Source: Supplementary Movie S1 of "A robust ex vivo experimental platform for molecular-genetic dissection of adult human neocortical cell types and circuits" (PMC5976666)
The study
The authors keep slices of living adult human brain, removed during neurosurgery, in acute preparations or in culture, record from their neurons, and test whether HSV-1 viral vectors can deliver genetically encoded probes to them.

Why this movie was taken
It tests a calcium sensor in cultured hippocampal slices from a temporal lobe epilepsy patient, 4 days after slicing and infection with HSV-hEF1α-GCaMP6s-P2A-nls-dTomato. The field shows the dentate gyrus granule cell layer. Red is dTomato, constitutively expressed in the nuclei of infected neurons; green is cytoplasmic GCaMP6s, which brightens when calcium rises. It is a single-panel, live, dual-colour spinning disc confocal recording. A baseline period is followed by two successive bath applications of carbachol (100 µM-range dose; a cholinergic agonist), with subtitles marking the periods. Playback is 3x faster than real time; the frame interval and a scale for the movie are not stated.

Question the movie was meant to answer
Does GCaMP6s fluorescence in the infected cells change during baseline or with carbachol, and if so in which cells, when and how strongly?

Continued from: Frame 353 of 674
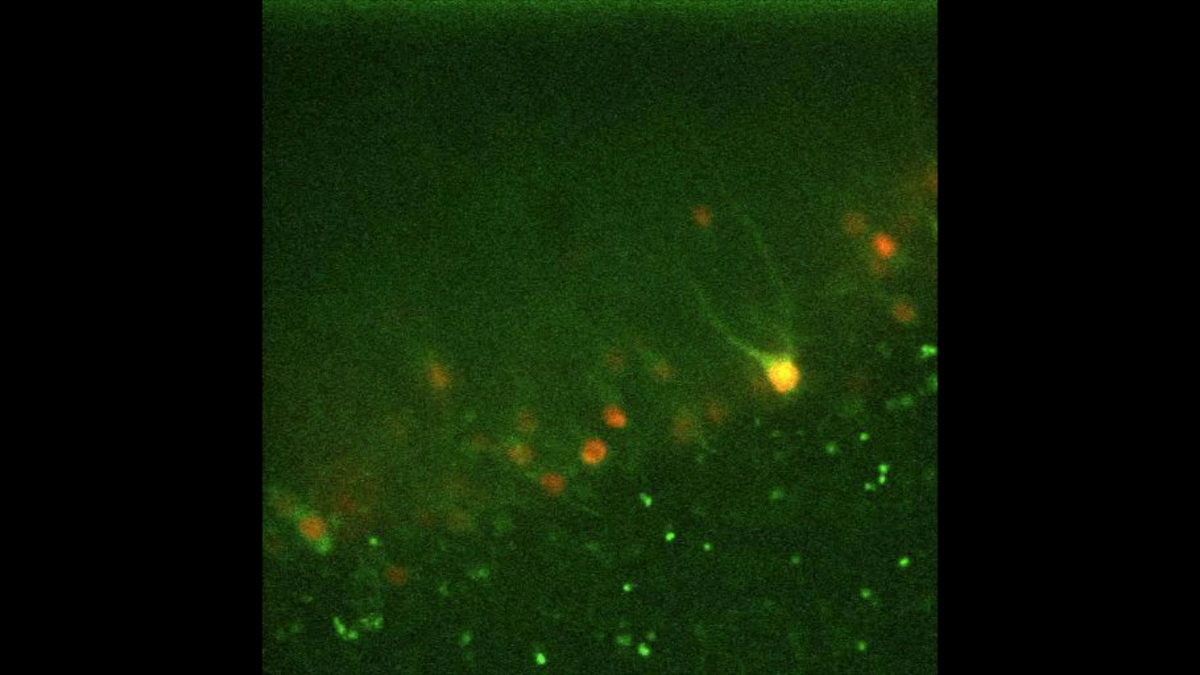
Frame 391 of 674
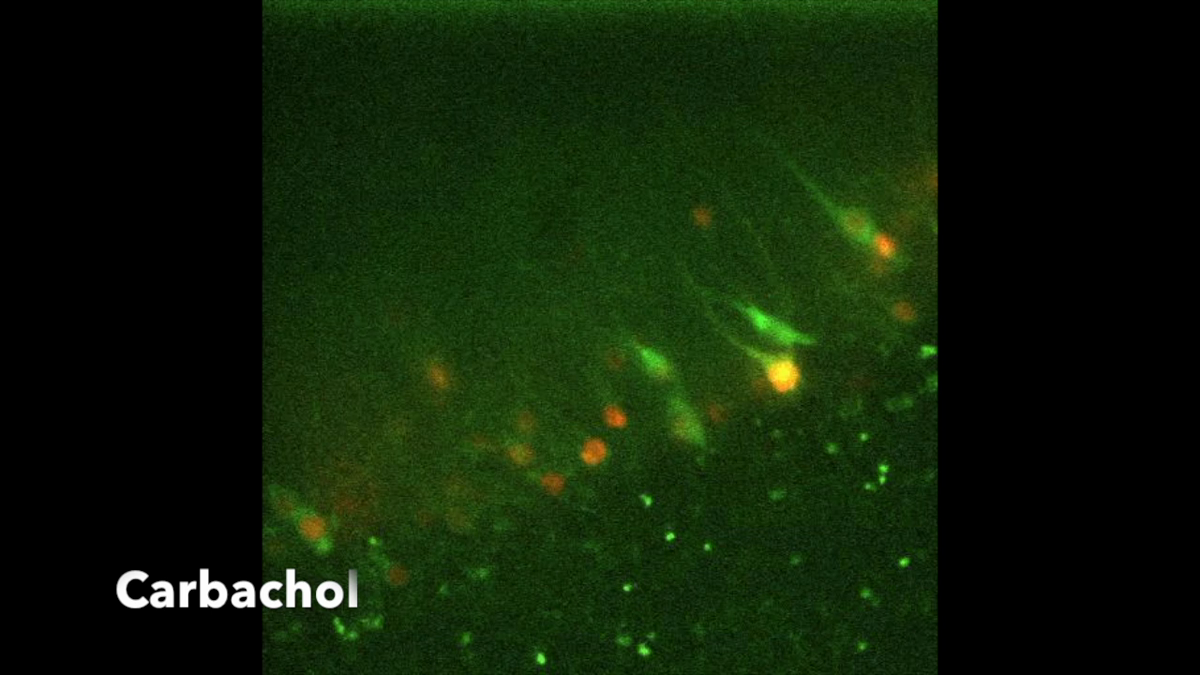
The granule layer answers the second carbachol application with another volley, so the earlier pause did not reflect lasting receptor desensitization. A cell at the edge of the field beyond the bright neuron fires first, by frame 371, just as the label starts to appear: GCaMP6s fills its soma and a process toward the molecular layer, then fades within about a dozen frames. In the first application the cells waited some twenty frames after the label, so this lone early burst could well be spontaneous, like the isolated burst in the same region during the pause. Then, within one or two camera images, two mid-band neurons, a cell beside the bright neuron and a previously silent dTomato-positive cell beyond it light up together, the last showing a long dendrite. One of the mid-band pair is the neuron that fired alone in baseline, so an excitable cell is among the first recruited.

The far-end pair, among the first to fire in the first volley, stays at rest, and the bright neuron shows no clear surge. No fixed cell therefore starts the response; probably carbachol brings many neurons near threshold, and synaptic input or local excitability decides which fires first. The two most strongly dTomato-positive mid-band cells, which fired early last time, have not fired again yet, so infection strength does not set the order.

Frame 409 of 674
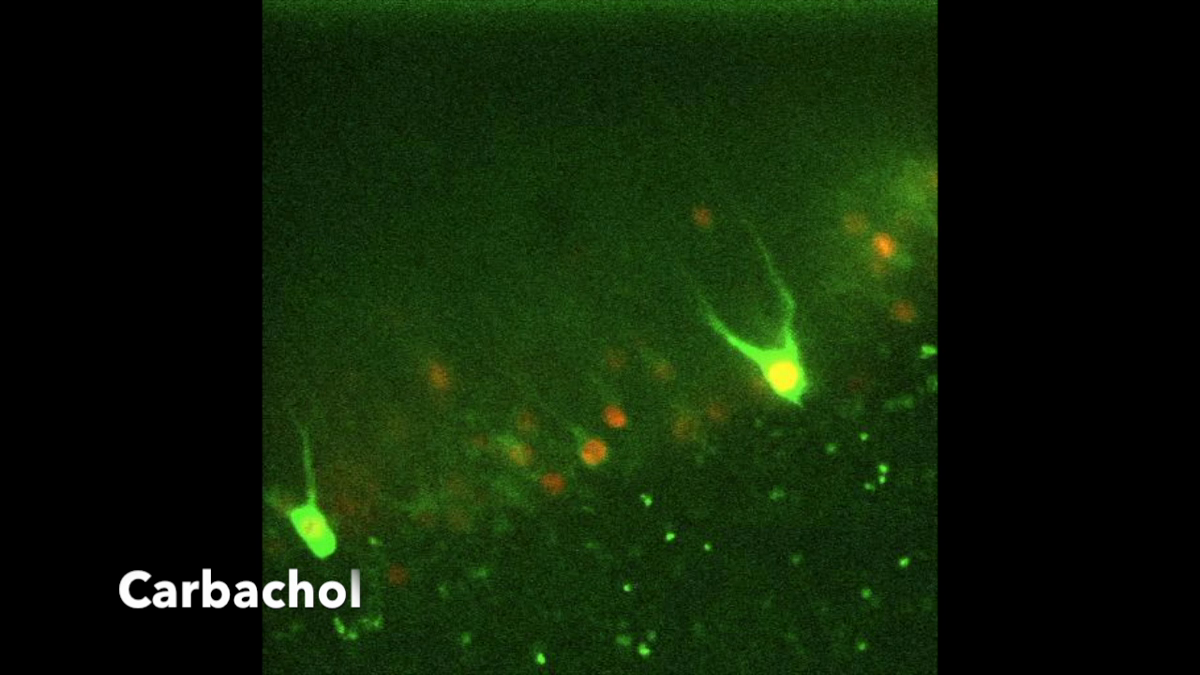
The second volley passes from cell to cell and now reaches the two neurons that had held back: the bright neuron and one far-end cell surge together within about three frames. GCaMP6s fills the far-end soma and its dendrite, along with both main dendrites of the bright neuron and a short hilar-side process, possibly its axon hillock. Probably bursts of spikes opened calcium channels in the soma and spread back into the dendrites.

Before this, the mid-band cells and the neighbour beside the bright neuron were already fading as a molecular-layer-side cell flashed briefly; a strongly dTomato-positive cell beyond the bright neuron followed. The hilar-side cell and the blurred cells between the far end and mid-band, which opened the first volley, also fire weakly between frames 395 and 407. A blurred glow now beyond the bright neuron is probably out-of-focus neurons.

The far-end cell was among the first to fire in the first volley but fires well after the start here, while the bright neuron again follows its close neighbour. Near-simultaneous firing at opposite ends, with quiet nuclei between, suggests shared synaptic drive or coincidence rather than a spreading wave. The two most strongly dTomato-positive mid-band cells, which responded last time, have not fired again yet.

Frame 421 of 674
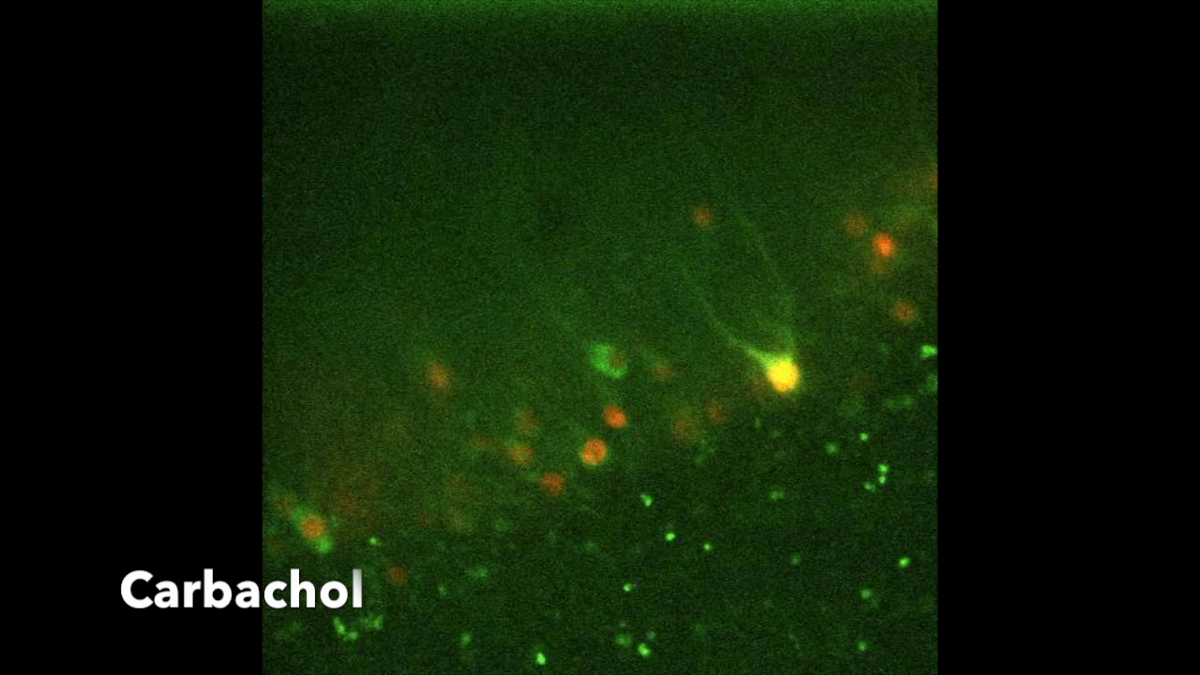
The second volley keeps moving through the granule layer as brief, staggered bursts. While the bright neuron and far-end cell recover, a mid-band neuron with one of the strongest dTomato nuclei fires, near frame 413: GCaMP6s abruptly outlines its soma and a long dendrite toward the molecular layer, then largely clears within about eight frames. It also fired in the first volley, where it came about ten frames before the bright neuron; now it follows it. A cell near the field edge beyond the bright neuron and a blurred soma on that neuron's hilar side flash briefly too, and a neuron on the molecular-layer side of mid-band is now lighting up around a dim nucleus.

The far-end soma falls back to its modest rim. The bright neuron's dendrites fade more visibly than its soma, but much of the soma reached the display ceiling at the peak, so faster dendritic extrusion cannot be inferred from this. Firing again jumps between separated cells, favouring individual threshold crossings or sparse synaptic recruitment over a spreading wave.

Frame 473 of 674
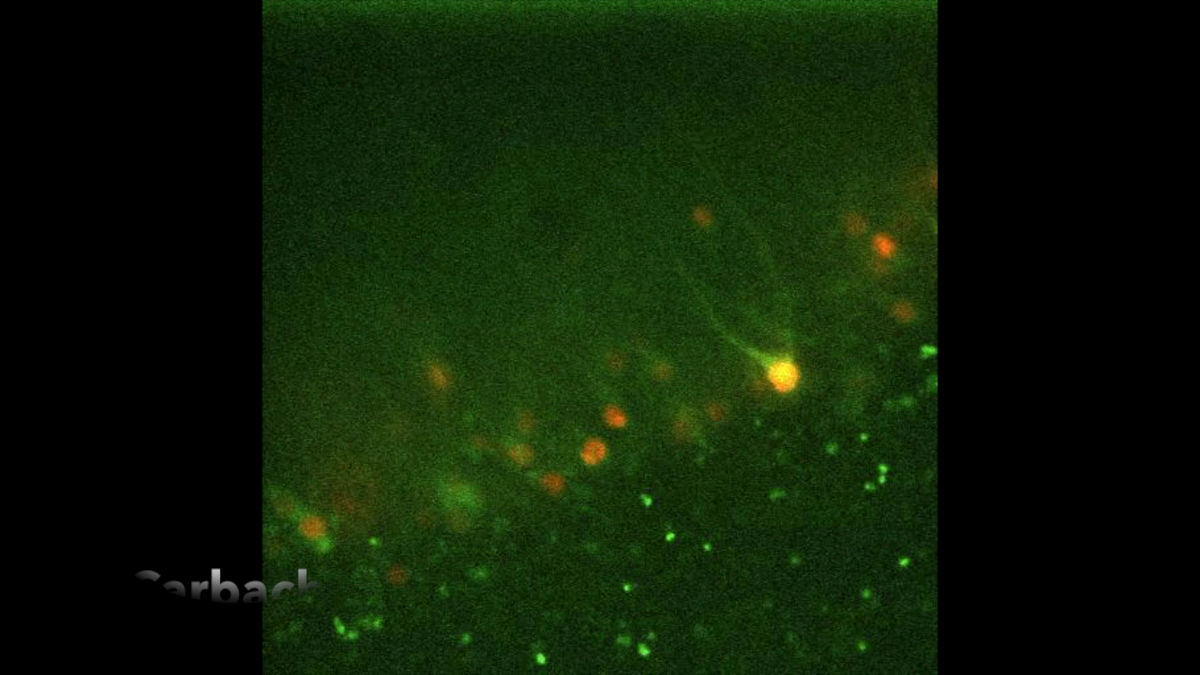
The second carbachol volley thins into isolated bursts, with one neuron still firing as the label fades. The molecular-layer-side cell recovers while a mid-band neighbour fires, then a cell with one of the strongest dTomato nuclei fills its soma and thick proximal dendrite with GCaMP6s, near frame 437. Over the next dozen frames activity jumps to the far-end neighbour, to the edge cell that opened this labelled period, to a blurred cell between the far end and mid-band, and to a long-dendrite cell beyond the bright neuron that is firing for the second time. A hilar-side cell fires faintly near 457. After a short lull, a blurred soma on the hilar side beyond the bright neuron flashes near 469, and an out-of-focus soma between the far end and mid-band is now active.

The far-end neighbour fires without its partner, although the two rose together in the first volley. They are therefore not obligately coupled; shared drive or coincidence probably aligned them earlier. Repeat firing by the edge and long-dendrite cells within one labelled period shows that a cell can recover enough excitability to burst again while the label is up. The bright neuron returns to rest and does not surge again. Rapid recovery again favours brief spike bursts with effective calcium clearance, while the late firing suggests some muscarinic drive remains, though spontaneous activity could explain the last events.

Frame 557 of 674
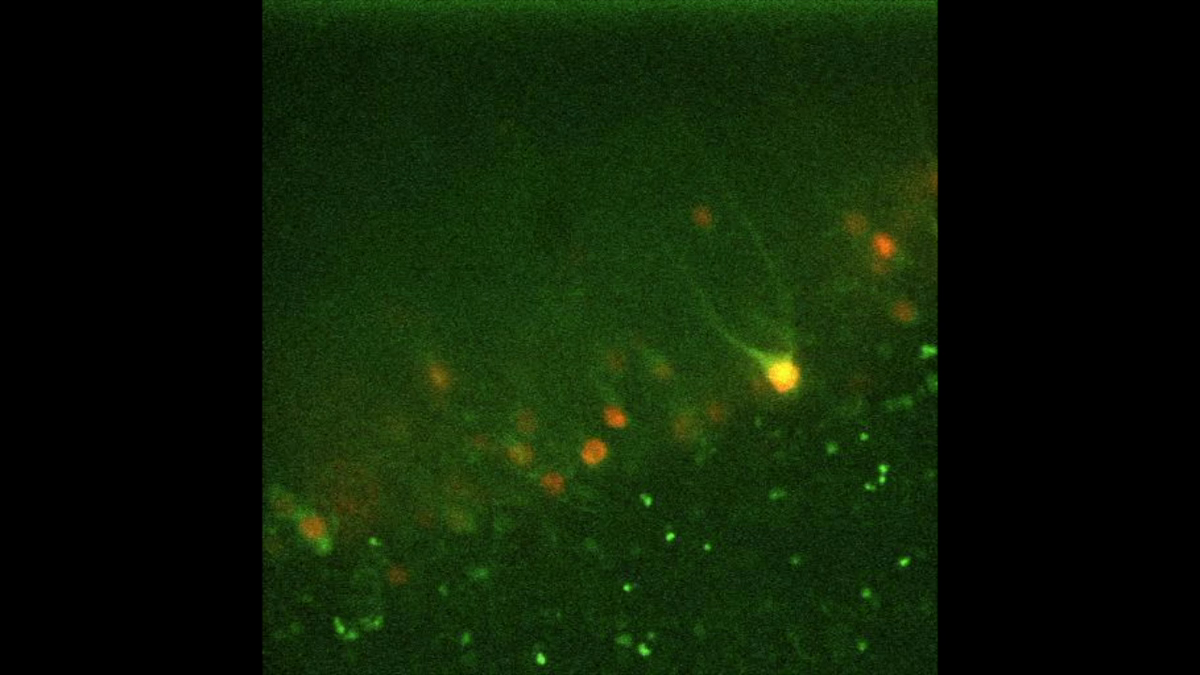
Bursting continues just after the second carbachol label disappears, before the layer falls quiet. The mid-band neuron that fired alone in baseline bursts first, near frame 481; the far-end cell follows with a strong burst that fills its soma and a dendrite reaching toward the molecular layer, and the edge cell beyond the bright neuron fires near 493. Each is back near rest within about a dozen frames. All three had fired earlier, so cells can evidently burst again once calcium is cleared and excitability recovers. Residual carbachol could be driving them, but the baseline and pause transients mean spontaneous bursts cannot be excluded.

Two cells on the hilar border then brighten together and much more slowly. A soma between the far end and mid-band and a faint soma with a curved process below the bright neuron start near 493–497 and peak within about ten frames, although far apart. The second returns to rest by about 533, losing half its signal in about sixteen frames; the first stays well above its earlier level. Their slowness and position suggest a different cell type or calcium source, perhaps interneurons, which M1 receptors excite in the mouse hilus (PMC5543060), or glia or store release; none of these is shown.

One weak mid-band flash follows near 527. The bright neuron and strong mid-band nuclei show no new surge, so the second volley, like the first, ends without a layer-wide plateau.

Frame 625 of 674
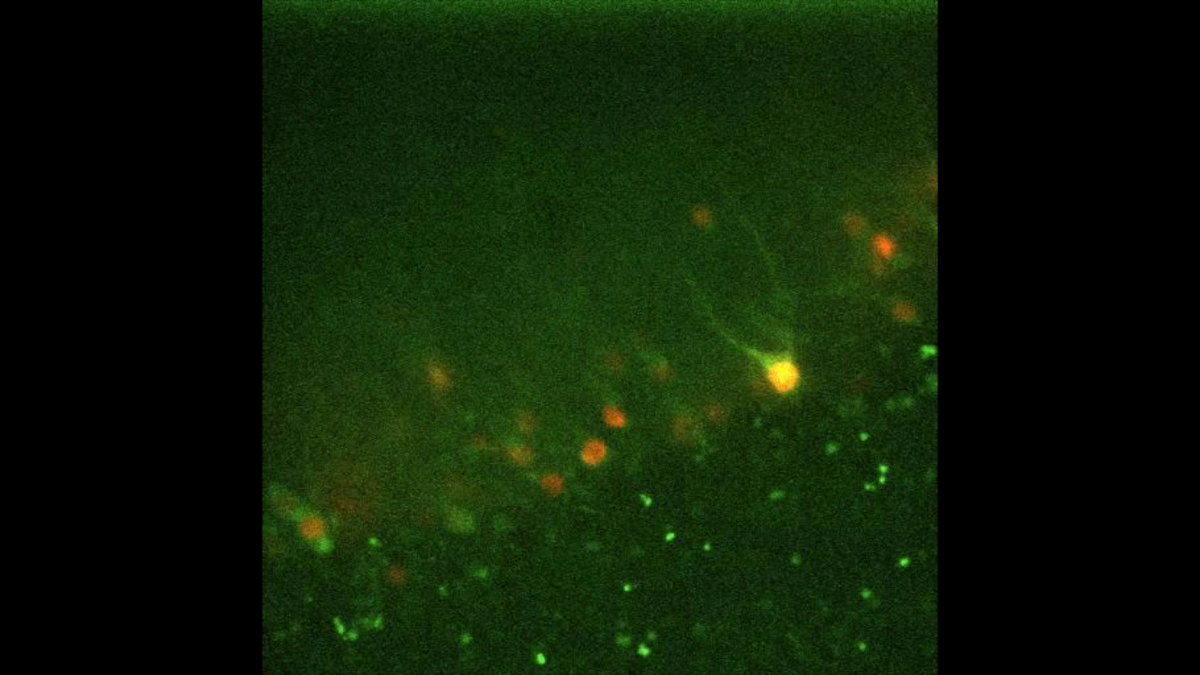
The granule neurons show no clear new burst after the second carbachol period, but one cell on the hilar border keeps changing its calcium slowly. The soma between the far end and mid-band, which had been settling, brightens again in two broad humps near frames 593 and 611, each rising over about ten frames or less and about a quarter to half as large as its first slow rise. These stand well above the noise and no tissue shift accompanies them, so calcium is probably rising, through intermittent low-rate firing or repeated store release. Its slow time course still sets it apart from the granule-layer bursts. Its counterpart below the bright neuron stays at rest, so the two are not locked together.

Elsewhere the far-end pair keeps its modest GCaMP6s rim, the strong mid-band nuclei remain nearly bare, and the bright neuron's soma and dendrites hold steady. As after the first exposure, these cells have cleared their calcium, so two rounds of stimulation have left neither overload nor self-sustaining discharge in this sampled subset. Whether drug washout, inhibition or receptor desensitization ended the volley remains unresolved.

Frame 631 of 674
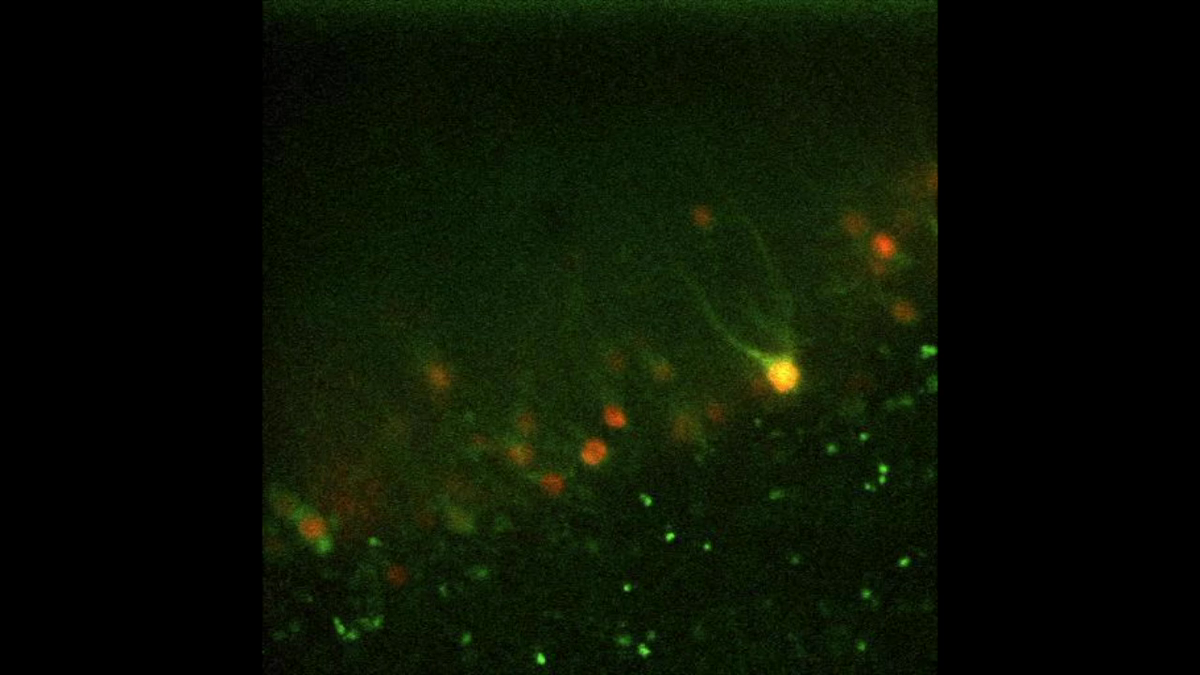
The granule neurons remain at rest, and none fires a new burst over these six frames. The far-end pair keeps its GCaMP6s rim, the strong mid-band nuclei stay nearly bare, and the bright neuron holds its soma signal. The diffuse haze falls by nearly the same absolute amount across molecular layer, granule layer and hilum, in the dTomato channel as well as the GCaMP6s channel, while cells keep their signal above it. Calcium leaving the neuropil could not dim dTomato, so this is probably a drop in stray background light rather than physiology.

The bright neuron's dendrites stay where they were, with only noise-level differences, so neither dendritic calcium entry nor tissue movement is needed. The hilar-border soma between the far end and mid-band dims by a few levels above its surroundings, continuing to settle after its last slow hump. That hump preceded the change in haze, so it still reads as a real calcium rise.

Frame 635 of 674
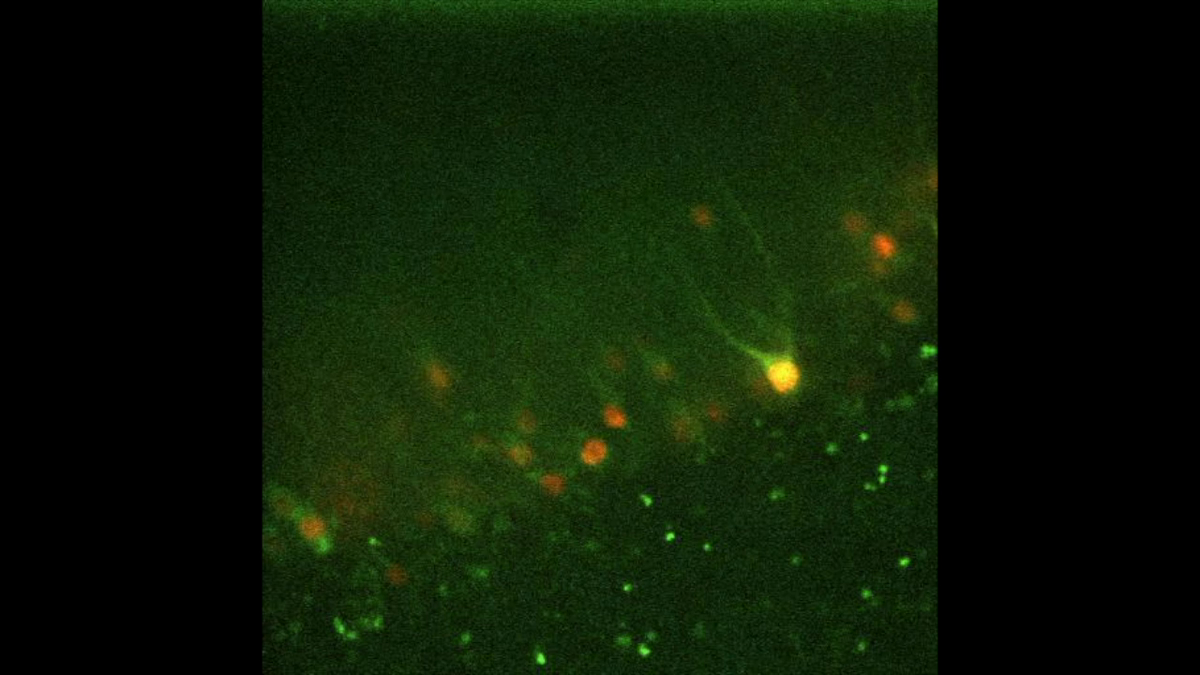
The granule neurons stay at rest: none fires a burst, and the far-end pair's GCaMP6s rim, the nearly bare mid-band nuclei and the bright neuron's soma hold their previous levels. Most of the diffuse haze returns across molecular layer, granule layer and hilum alike, in both channels and including areas without infected cells, with no somatic transient accompanying it. A neuropil calcium rise could not restore dTomato-channel background as well, so the rapid loss and return strengthen the reading of a change in stray light.

The bright neuron's finest dendrites partly sink into the returning haze but do not move, and no process brightens beside the mid-band nuclei beyond the noise, so there is no sign of dendritic calcium entry. The hilar-border soma between the far end and mid-band dims slightly further, so it gives no sign of renewed activity, though it remains brighter than before its first slow rise.

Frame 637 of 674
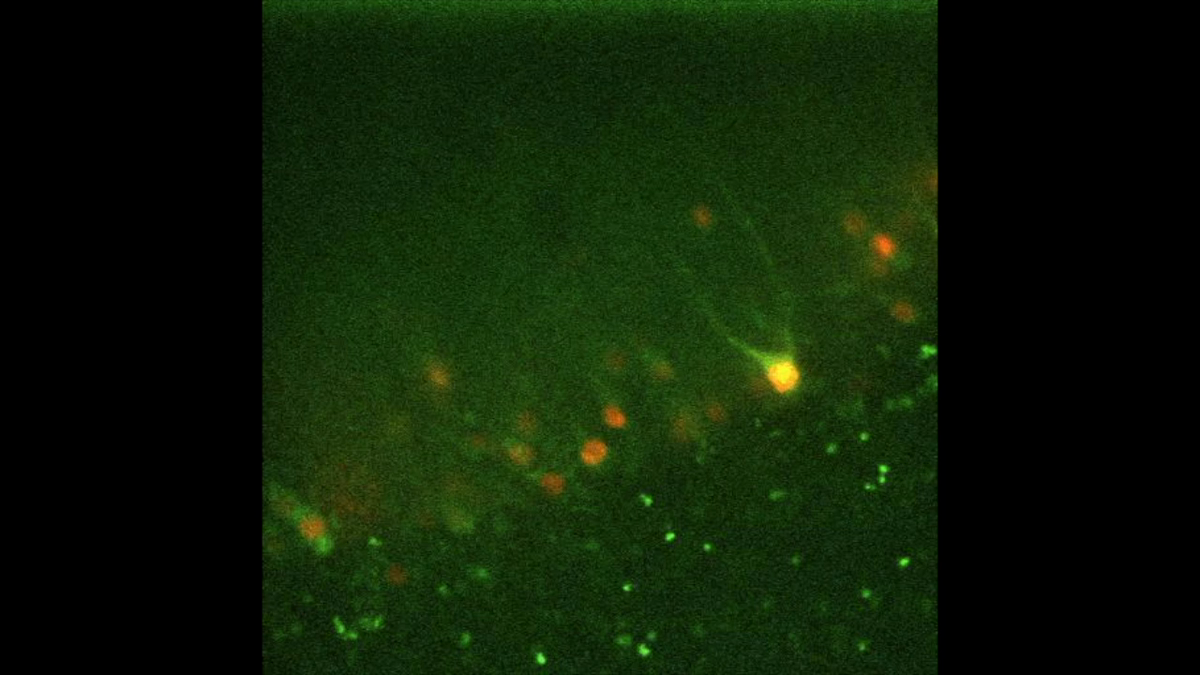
The granule neurons remain at rest over these two frames, with no clear burst in any infected cell. The far-end pair keeps its GCaMP6s rim around sensor-poor nuclei, the mid-band nuclei stay nearly bare, and the bright neuron shows no surge in its soma, while its finer dendrites look slightly less continuous.

One blurred spot between the far end and mid-band, on the molecular-layer side, becomes marginally clearer in GCaMP6s. It may be an out-of-focus soma with a small calcium rise, but the haze across the tissue also strengthens slightly and the spot barely exceeds the flicker, so a background or focal change is at least as likely. The hilar-side soma stays faint too. Two frames are too few for GCaMP6s to distinguish silence from isolated spikes, so this adds little beyond continued quiet after the second volley.

